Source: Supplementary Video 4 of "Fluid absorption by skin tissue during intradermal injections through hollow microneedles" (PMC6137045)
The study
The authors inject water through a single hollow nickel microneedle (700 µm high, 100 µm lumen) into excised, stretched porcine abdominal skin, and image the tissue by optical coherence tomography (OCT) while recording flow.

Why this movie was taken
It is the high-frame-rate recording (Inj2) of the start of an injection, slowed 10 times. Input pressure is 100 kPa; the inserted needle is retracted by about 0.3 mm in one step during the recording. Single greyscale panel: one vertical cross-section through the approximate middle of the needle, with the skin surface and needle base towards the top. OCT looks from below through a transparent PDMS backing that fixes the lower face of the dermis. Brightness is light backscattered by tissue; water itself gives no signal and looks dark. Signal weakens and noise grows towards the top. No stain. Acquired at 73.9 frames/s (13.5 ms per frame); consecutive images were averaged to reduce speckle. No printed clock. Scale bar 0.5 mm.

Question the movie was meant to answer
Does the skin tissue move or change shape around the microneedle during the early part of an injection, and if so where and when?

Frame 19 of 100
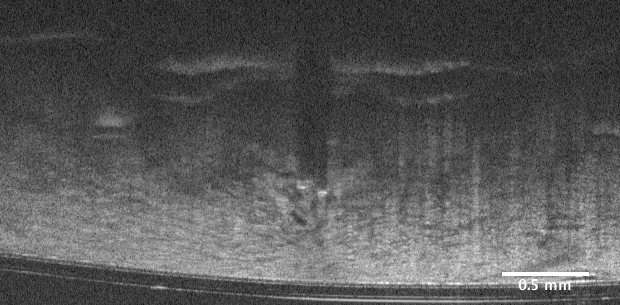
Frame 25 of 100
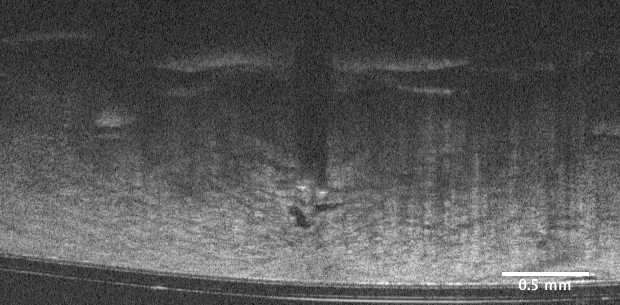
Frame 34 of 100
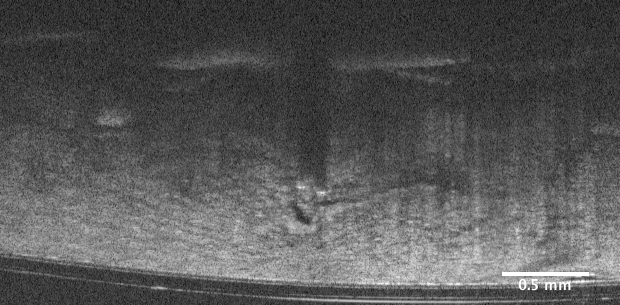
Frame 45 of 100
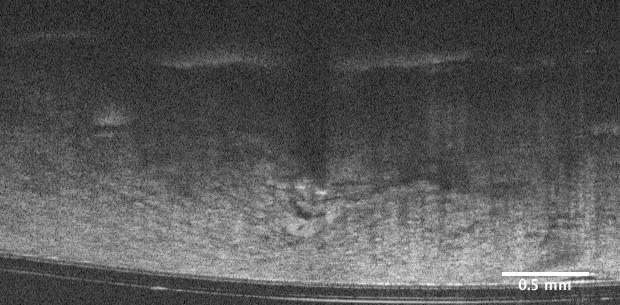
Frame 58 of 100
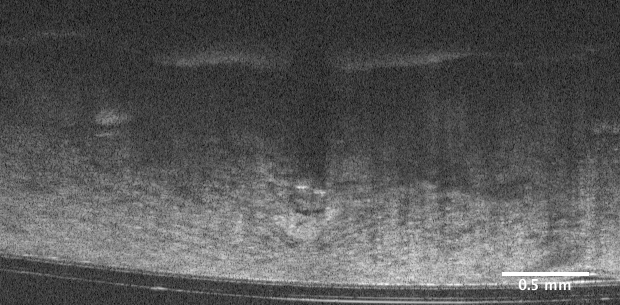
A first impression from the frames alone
One-sided lateral splitting of the dermis, with the far part darkening before its link to the tip is clear. Seen: a narrow fissure runs roughly along the weave to about 0.7 mm by frame 34 and its dark zone reaches about 1.2 mm by frame 45-51, only on one side. The far part darkens, faintly, before the connecting streak becomes distinct. Tissue above is lifted while tissue below is pressed slightly down. Inference: pressurised water opens weak planes between collagen bundles, like a hydraulic fracture, and reaches this section partly by a route outside it. Spread would then be set by bundle direction and not by uniform diffusion from the tip.

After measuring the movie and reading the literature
Injected water splits skin sideways, one side further
In one injection of water into pig skin, tissue on one side of the needle parted along a near-horizontal plane, with the parted region growing outward to about 1.3 mm within half a second; the dark slit, sharp only out to about 0.8 mm, then faded while the tissue stayed swollen.

One injection of two testable shows this event, and the decisive controls (retraction without pressure, volumetric imaging, collagen orientation) do not exist here. The claim is therefore confined to Inj2.

Before retraction the tissue is still (the paper's Fig. S7c agrees). After the needle lifts, tissue swells on both sides: opening passes 2 px by about frame 18 out to 0.33 mm right and 0.41 mm left. The sides then diverge. The left fades to 2-3 px near 0.6 mm at frame 45. On the right a plane parts: at 0.62-0.74 mm the displacement profile is smooth at frame 27, and by frame 31 tissue above has risen 6.5 px while tissue 6 px deeper has sunk 2.7 px. A dark slit appears there at frame 29, absent on the mirrored path. Beyond 0.8 mm the opening grows outward, reaching 0.85 mm near frame 29 and 1.31 mm between frames 43 and 53 depending on the band measured. A thin dark line is demonstrable only to about 0.8 mm; the broader dark zone further out may be partly shading.

The reader's point that the far part darkens before its link is half right. The lower link is late. A missed upper streak runs from the needle rim to about 0.45 mm by frames 21-23, and tissue within 0.33 mm opens first. Yet 0.62-0.74 mm opens before 0.45-0.56 mm in 7 of 8 measurement settings, mostly by 0.5-3 frames. Averaging blurs 1-2 frames, so this hints at a route outside the section without showing one. I put that at 35%.

The slit is brief: its contrast reaches background by frames 60-80 even when followed as it moves, while the tissue there stays about 20 px expanded. From 1 s the paper's strain maps show a two-sided V, so the one-sidedness is early.

Inj1 shows a V with unequal sides and short oblique slits, but no long split.

Seen: parting, its timing and its side. Untested: water filling, pressure as the cause, guidance by bundles. Fluid-driven delamination is the best account (about 70%). The paper pictures the streak (Fig. 3c) and the one-sided strain (Fig. 4a, 0.2 s) without remark. A thin transient slit does not contradict its statement that no single cavity forms; its axisymmetric assumption is doubtful for these early frames. Nearest opened work, PMC13308357, describes permeation, swelling and then delamination in aorta. What is left as new is one dermal example with its timing and its fading.

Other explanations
1. Partly fed by a route outside the section: about 35%. For: 0.62-0.74 mm opens before 0.45-0.56 mm in 7 of 8 settings; local jump larger at 0.51-0.65 than at 0.42-0.47 mm. Against: 0.10-0.33 mm opened 4 or more frames earlier; rim streak present by frame 21; lag within the 1-2 frame averaging blur in several settings. It can coexist with delamination.
2. Shadow or motion artefact: about 5% for the slit, likely for part of the broad dark zone. For: straight vertical edges near x 400 and 475; no narrow ridge beyond 0.8 mm. Against: displacement jump.
3. Elastic recoil from retraction alone: about 12%. For: no pressure-free control; base release lets tissue rise. Against: needle stationary from about frame 17, growth at 27-60.
4. Distributed swelling without a split: about 10% overall. For: fade of the slit with expansion kept; V-shaped strain at 1 s and later. Against: jump at frame 31.

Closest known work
Nearest opened: PMC13308357 (passages): injected fluid in porcine aortic wall goes from intralamellar permeation and swelling to a fluid-filled delamination cavity, described as hydraulic fracture in a layered poroelastic tissue. Same mechanism and order; differs in tissue, loading and imaging. PMC6137045 (source, opened): streak and one-sided strain pictured, not discussed. Not opened, search abstract only: PMC13193004 (human aorta, single-plane delamination), PMC5454344 (poroelastic cylinder). Left as new: one dermal example from a microneedle, timed at 13.5 ms per frame, and fading of the slit while expansion persists.

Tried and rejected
Splice or global jump: none. Contrast controls (mirror, 18 px above/below): no matching onset at 0.6-0.7 mm, but the innermost segment of the 18-px-above path also darkens, as the upper streak. Local-jump controls: 25 px below mostly under 2 px but up to 2.9; 25 px above reach 9 px of opposite sign, so single-column local values are not trusted. Band choice shifts single columns (x 410 by up to 8 frames, x 540 by up to 10). Columns x 280-320 and 480 track poorly. My first wording, a single ordered front continuous from the tip and a slit to 1.2 mm, was withdrawn after a check. A call on a mistyped paper id returned an irrelevant paper. Video 7 (different protocol) and Video 1 (same injection as Video 3) not opened.

